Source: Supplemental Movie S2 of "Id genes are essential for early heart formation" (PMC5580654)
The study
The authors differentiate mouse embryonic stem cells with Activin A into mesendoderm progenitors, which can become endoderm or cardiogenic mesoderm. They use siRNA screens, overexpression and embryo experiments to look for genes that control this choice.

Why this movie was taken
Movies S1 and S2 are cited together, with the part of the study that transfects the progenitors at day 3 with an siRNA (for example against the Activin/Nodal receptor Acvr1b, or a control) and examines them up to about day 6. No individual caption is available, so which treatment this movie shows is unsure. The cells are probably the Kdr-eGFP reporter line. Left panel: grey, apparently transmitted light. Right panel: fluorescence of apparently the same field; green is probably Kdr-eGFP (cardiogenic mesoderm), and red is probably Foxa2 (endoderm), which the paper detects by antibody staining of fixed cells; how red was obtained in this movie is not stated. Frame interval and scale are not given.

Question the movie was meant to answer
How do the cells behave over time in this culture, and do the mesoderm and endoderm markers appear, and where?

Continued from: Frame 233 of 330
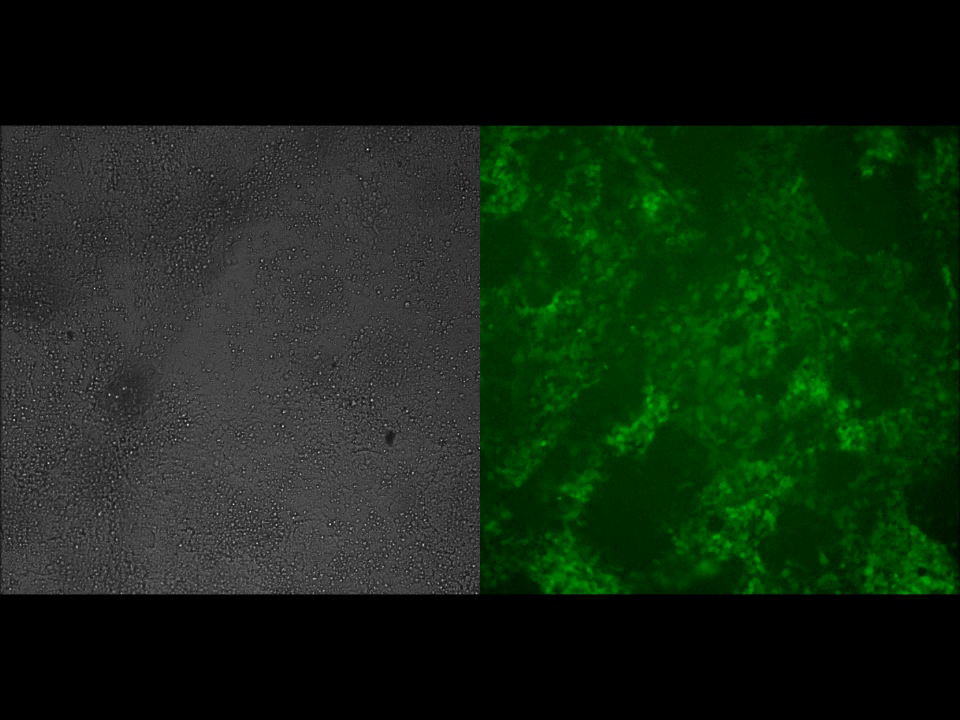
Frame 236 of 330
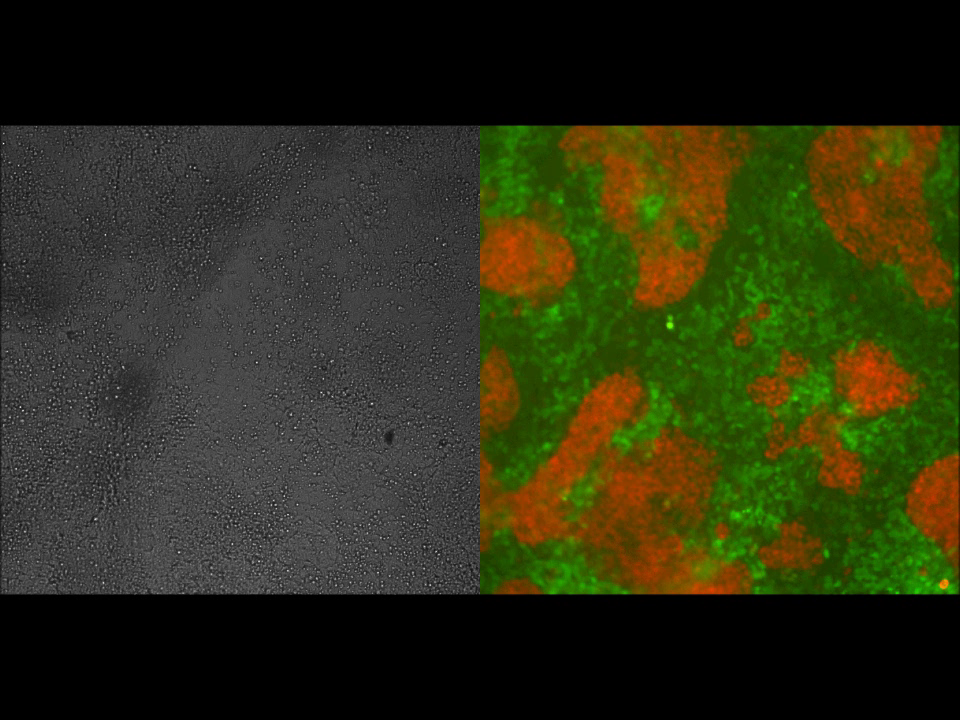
The culture has resolved into two largely complementary tissues: Foxa2-positive endoderm covers about two fifths of the field and fills most of the Kdr-poor domains, with Kdr-eGFP mesoderm lying between and around them. Foxa2 is seen at full strength everywhere at once, while Kdr groups keep their places. That is too abrupt for transcription and protein accumulation, so this is probably an endpoint antibody stain of fixed cells, and Foxa2 onset remains unknown.

The larger endoderm islands are compact and smooth-edged, including the strip beside the lower-central Kdr band, while several small ones on the right are ragged; mesoderm forms a looser mesh. Kdr-positive cells had been thinning on the ground now held by Foxa2, from about 12% of its area at frame 201 to 7% at 231, while increasing outside it. This supports lineage sorting, helped perhaps by endoderm keeping its E-cadherin as it does in embryos [PMC8277579], although local signals or loss of Kdr could also contribute. Some Kdr-poor spaces lack Foxa2, so not every negative cell is endodermal. A bright Kdr pocket inside the upper island sits in a Foxa2-free hole; other small overlaps could be stacked cells or mixed identity.

The endoderm does not rule out Acvr1b knockdown. In the companion movie, Foxa2 nuclei fill nearly the whole field and Kdr-positive cells cover under 1%, against about 20% here. This culture is thus the more mesodermal, as partial loss of Acvr1b would predict, but its siRNA is not identified.

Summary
Mesendoderm progenitors fused, attached, spread and then separated into two fates. Times are frame numbers, because no interval is given; each recorded image lasts about five frames, so events are timed only that finely. From frame 1 to about 80, loosely held aggregates moved among stationary single cells, met, fused and rounded up, as expected of cohesive tissues whose cells can exchange neighbours. From about frame 61 to 130, they attached and flattened into a nearly continuous layer, probably as integrin adhesion and protrusion overcame cohesion. Faint Kdr-eGFP appeared in the earliest sheets from about frame 100 and was clear by 121, though part of that last step may be optical. Positive cells then covered about 7% of the field at frame 146 and 19% at 201, gathering into bands and meshes around Kdr-poor domains. From 201 to 231 coverage levelled off near 20%, while groups rearranged and the large lower-central negative domain grew. From frame 236, a single still picture held to the end, Foxa2 filled most of the Kdr-poor domains. Its sudden, field-wide appearance is probably an endpoint stain. New activation, differential adhesion and local signals could all have contributed to the pattern.

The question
The movie answers this partly. Cell behaviour is clear: fusion (frames 1–81), spreading (61–130) and a nearly confluent layer (146 onward). Kdr-eGFP appears in scattered groups across the culture (about 100–146), then forms territories (176–231). Foxa2 is visible at frame 236, in islands largely complementary to Kdr-eGFP, so both fates arose in one culture. When endoderm began cannot be told, because Foxa2 was probably not recorded earlier. The siRNA also remains unknown, but the companion movie S1 helps: there Foxa2 fills nearly the whole field and Kdr-positive cells cover under 1%, against about 20% here. Since endoderm depends on robust Activin/Nodal signalling [PMC2627943], this culture looks more like the Acvr1b siRNA and S1 like its control. Surviving endoderm islands could come from cells that took up little siRNA. This rests on one field each, so it is a likely reading, not proof. Kdr alone does not prove cardiac identity.

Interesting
1. Kdr-positive pockets lie enclosed within or between Foxa2 islands (frame 236); the lower-central band and upper-right group were already bright at frame 201, and the pocket in the upper island brightened late. Endoderm may signal to, or trap, neighbouring mesoderm. Moderately sure of the arrangement, unsure of the cause. Test with a live Foxa2 reporter, cell tracking and mixing of sorted populations.

2. Kdr-positive cells thin out on the ground later held by Foxa2 (12% of its area at frame 201, 7% at 231) while increasing elsewhere, and the larger endoderm borders are smooth. This suggests active sorting by cadherin adhesion or Eph/ephrin repulsion; in mouse gastruloids, E-cadherin islands sort into an endoderm-like region [PMC9033300]. Fairly sure of the change, less of sorting, since clonal growth or loss of Kdr could contribute. Test by mixing sorted, differently labelled cells, staining E- and N-cadherin, and blocking each pathway.

3. Kdr reporting follows attachment and spreading (frames 61–146), but spreading is not enough: in S1, aggregates spread from about frame 126, yet Kdr-positive cells still cover under 1% about 100 frames later. Attachment may permit mesoderm while signal level decides it; the later attachment in S1 could itself be a treatment or plating effect. Sure of the order, unsure of causality. Test by delaying attachment on non-adhesive dishes at fixed Activin levels, with and without Acvr1b siRNA, and timing Kdr transcripts.

